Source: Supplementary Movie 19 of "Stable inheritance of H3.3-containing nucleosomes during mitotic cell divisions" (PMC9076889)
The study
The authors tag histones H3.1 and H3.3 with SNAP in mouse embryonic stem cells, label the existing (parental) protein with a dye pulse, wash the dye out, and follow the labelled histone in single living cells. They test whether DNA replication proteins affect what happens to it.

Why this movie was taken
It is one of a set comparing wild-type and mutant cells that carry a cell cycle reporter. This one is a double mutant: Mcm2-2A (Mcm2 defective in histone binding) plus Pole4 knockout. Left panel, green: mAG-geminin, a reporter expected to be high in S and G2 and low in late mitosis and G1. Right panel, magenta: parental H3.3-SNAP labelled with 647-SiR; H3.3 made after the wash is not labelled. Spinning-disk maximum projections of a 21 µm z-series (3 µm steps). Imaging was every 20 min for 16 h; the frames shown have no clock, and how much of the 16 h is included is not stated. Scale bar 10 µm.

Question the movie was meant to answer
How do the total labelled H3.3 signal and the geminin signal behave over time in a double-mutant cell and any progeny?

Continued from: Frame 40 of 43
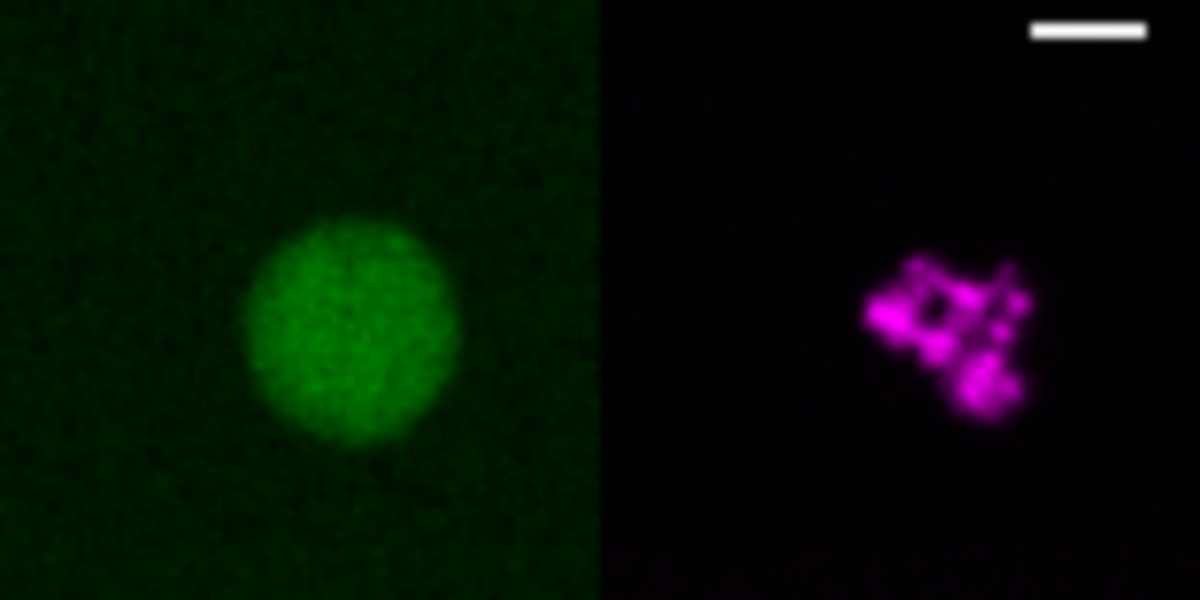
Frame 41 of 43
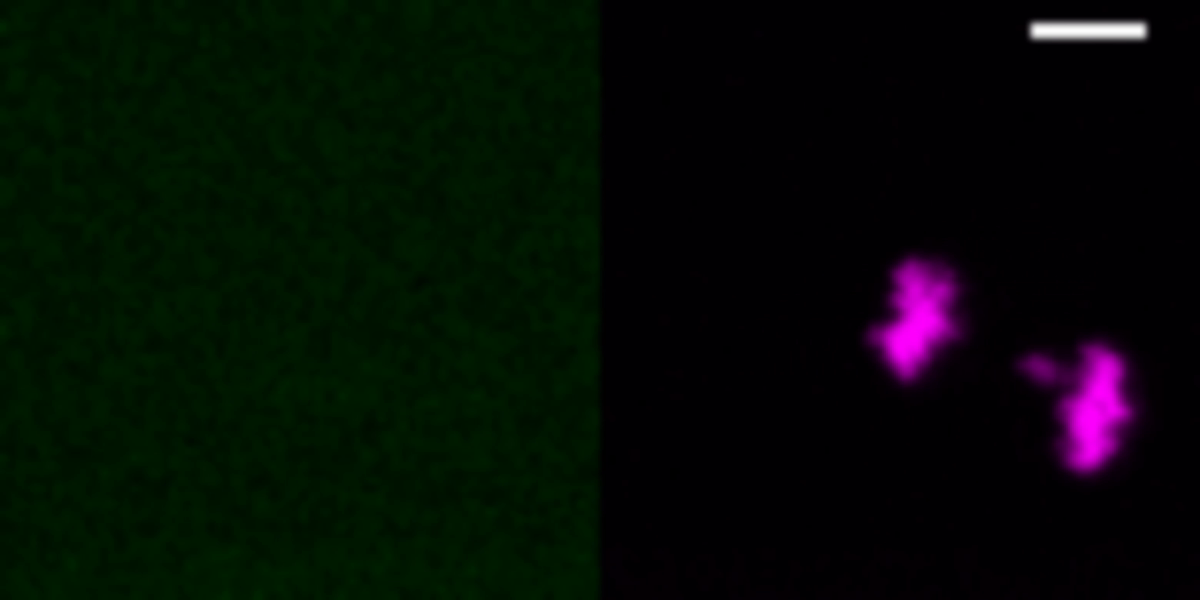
The cell has passed the metaphase-to-anaphase transition and split its chromosomes into two sets, so it is now in late anaphase or telophase. Parental H3.3 marks two compact plates, each about 11 µm long and roughly parallel, with centres about 17 µm apart. Alignment and separation fell between frames, within a nominal 20 min. Over the same step mAG-geminin drops to background. Dilution cannot explain so complete a loss, so APC/C, probably first with Cdc20, has destroyed it while triggering sister separation.

Each daughter set inherits substantial labelled H3.3, in similar amounts by eye. Near-even sharing is expected at division, and the still-condensed chromatin keeps brightness high, so replication-linked loss cannot be read from it.

A small H3.3-bearing piece, about 3 µm long, trails one set on the side facing its sister, faintly connected to it. It is probably a lagging chromosome or stretched arm; one event cannot be attributed to the double mutation. Cytokinesis cannot be judged without a membrane or cytoplasmic signal.

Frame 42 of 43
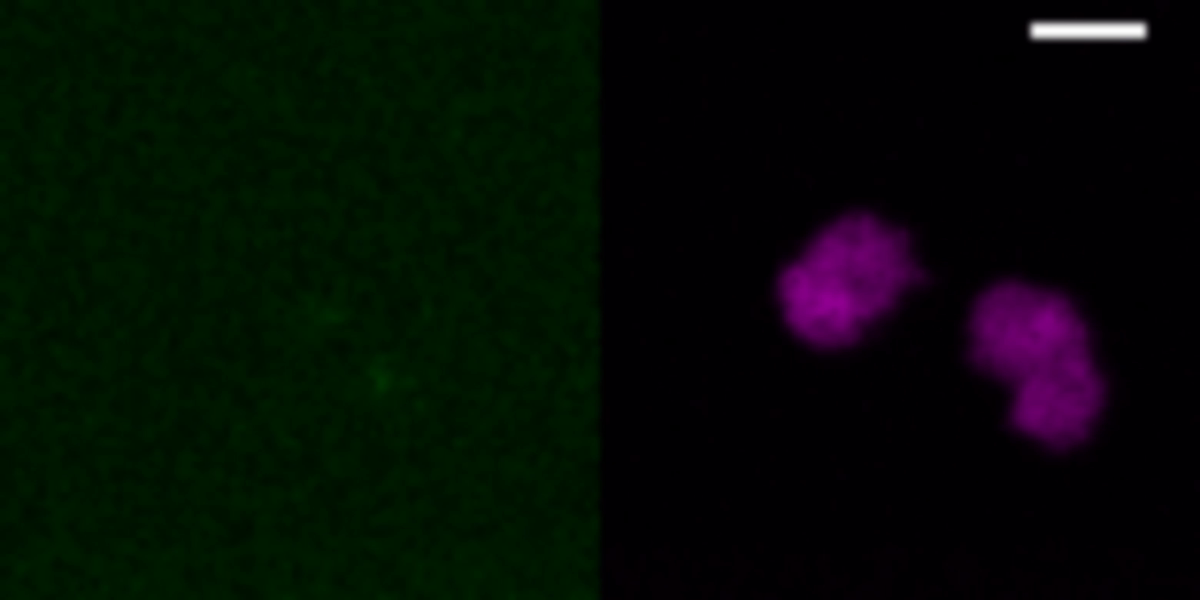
Both daughters have left mitosis and are entering early G1: each chromosome set has decondensed into an interphase-like nucleus, one oval and about 12 µm long, the other bilobed and about 15 to 16 µm long. Nuclear envelopes have probably re-formed around them. The nuclei now cover at least twice the area of the anaphase plates, so parental H3.3 dims mainly because the same histone is spread out. Both nuclei keep clear, similar signal, but halving at division and unpacking hide any earlier replication-linked loss.

mAG-geminin remains essentially at background, as expected if APC/C, now probably with Cdh1, keeps destroying it. Two barely detectable specks remain: one in the cleft between the lobes of the bilobed nucleus, the other about 3 µm outside the oval nucleus on the side facing its sister. They could be autofluorescence or reporter in a centrosome or Golgi region, midbody-associated signal, or noise for the fainter one.

The trailing H3.3 piece is no longer separate and no micronucleus is resolved, so it probably rejoined the bilobed nucleus, which favours an attached arm or late chromosome. The larger lobe is too big to be that piece alone; uneven envelope reassembly, or indentation at the cleft where the speck sits, could contribute.

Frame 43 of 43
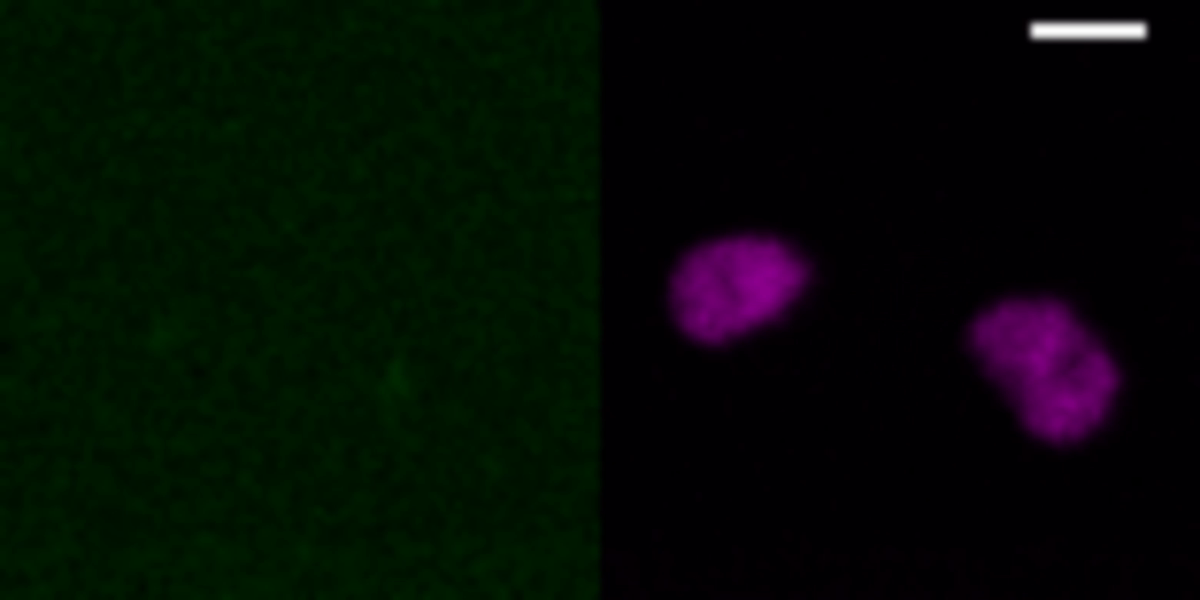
The daughters settle into early G1 and move apart: their nuclei go from about 18 to 27 µm between centres, almost entirely because one moves, which fits spreading and migration after division. Both nuclei smooth out as their envelopes and chromatin relax. The bilobed one becomes a bean shape with only a shallow dent, so its two lobes belonged to one nucleus, and no micronucleus is visible. Small H3.3-poor gaps may be nucleoli re-forming.

Geminin stays at background, consistent with APC/C-Cdh1 activity. The two faint specks now look less like midbody signal: one stays in the dent of the bean-shaped nucleus and the other lies within about 1 µm of the sister nucleus, even as the sisters separate. Perinuclear autofluorescence or residual reporter is therefore more likely, perhaps in the centrosome or Golgi region, which could also be where the nucleus is dented. A spot lay in the mother's notch in frames 2 and 3 too.

Parental H3.3 remains similarly bright in both daughters, with no further obvious loss. The double mutant thus passes substantial labelled histone to both progeny, but whether S phase cost it some requires summed intensities, bleaching correction and wild-type cells.

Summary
This double-mutant cell, followed from before or around S-phase entry, divides and passes labelled H3.3 to two daughters. Times assume every 20-min frame was kept. At frame 1 geminin is near background, as expected while APC/C-Cdh1 destroys it. It becomes clear by frame 7 (2 h) and climbs through S phase and probably G2, to a plateau per area from about frame 35. Meanwhile the nucleus covers about half again as much area by frame 32 (10.3 h), and parental H3.3, which cannot be replenished, dims gradually per area, by nearly half at frame 39.

At frame 40 (13 h) H3.3 marks condensed chromosomes and geminin fills the rounded cell, so the nuclear envelope has broken down. By frame 41 (13.3 h) the chromosomes have separated and geminin is at background, consistent with APC/C-driven destruction. By frame 43 (14 h) two early G1 daughters hold similar H3.3 signals. Forks displace parental histones, which Mcm2 and Pole3-Pole4 help recycle in other work; this movie shows no forks.

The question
The movie answers this largely. Geminin is at background at frame 1, rises from frames 4 to 7 onward, is high through frame 40, and is at background at frames 41 to 43. Parental H3.3 dims per area between frames 1 and 39, brightens on condensation at frame 40, and persists in both daughters. Summed over the projection, however, its signal changes little: about 10% lower at frame 39 than at frame 1, and in the two daughters together at frame 42 about equal to the start. The dimming is therefore mostly the same histone spread over a larger nucleus, and each daughter receives about half.

The study's companion movies of one wild-type, one Pole4-knockout and one Mcm2-2A cell behave alike: H3.3 per area falls by roughly 40 to 55% before mitosis as the nucleus enlarges, while the projected sum falls by only about 5 to 15%. Nothing seen in this double-mutant cell sets it apart. Maximum projections do not truly sum the nucleus, bleaching is uncorrected, and each genotype is one cell, so a modest replication-linked loss remains possible; a large one does not fit.

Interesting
First, geminin is about a third brighter over the H3.3-poor, probably nucleolar region (frames 20 to 38, except where the nucleus is bent or thin). The wild-type cell shows the same, so it is not caused by the double mutation; the Mcm2-2A cell instead has a gap dark in both signals. The reporter may partly enter nucleoli, or that region may simply exclude less of it than chromatin does. I am confident of the overlap, less of its cause. Confocal sections with a nucleolar marker, and mAG alone as control, would test it.

Second, the nucleus repeatedly notches and recovers (for example frames 2 to 4, 15 and 36), as nuclei in the companion cells also do. In frames 2 and 3 a faint geminin-channel spot lies in the notch, and in frames 42 and 43 a similar speck sits in the dent of one daughter nucleus. A centrosome or Golgi region pulling or pressing on a soft nucleus could explain both; neighbours could also squeeze it. The deformation is clear; the spots are near the noise and the cause is a guess. Imaging a centrosome marker, microtubules, actin and membranes, with brief drug treatments, would separate these.

Third, a piece of H3.3-bearing chromatin trails one anaphase set (frame 41), and one daughter nucleus is then bilobed (frame 42). This could be a lagging chromosome or stretched arm, possibly reflecting replication stress, which Pole4 loss causes in mouse fibroblasts (PMC5972231). Bean-shaped daughters also appear in the wild-type and Pole4-knockout movies, so the shape alone says little. Confidence is low from one division. Faster imaging with centromere markers, scored across genotypes, would test it.

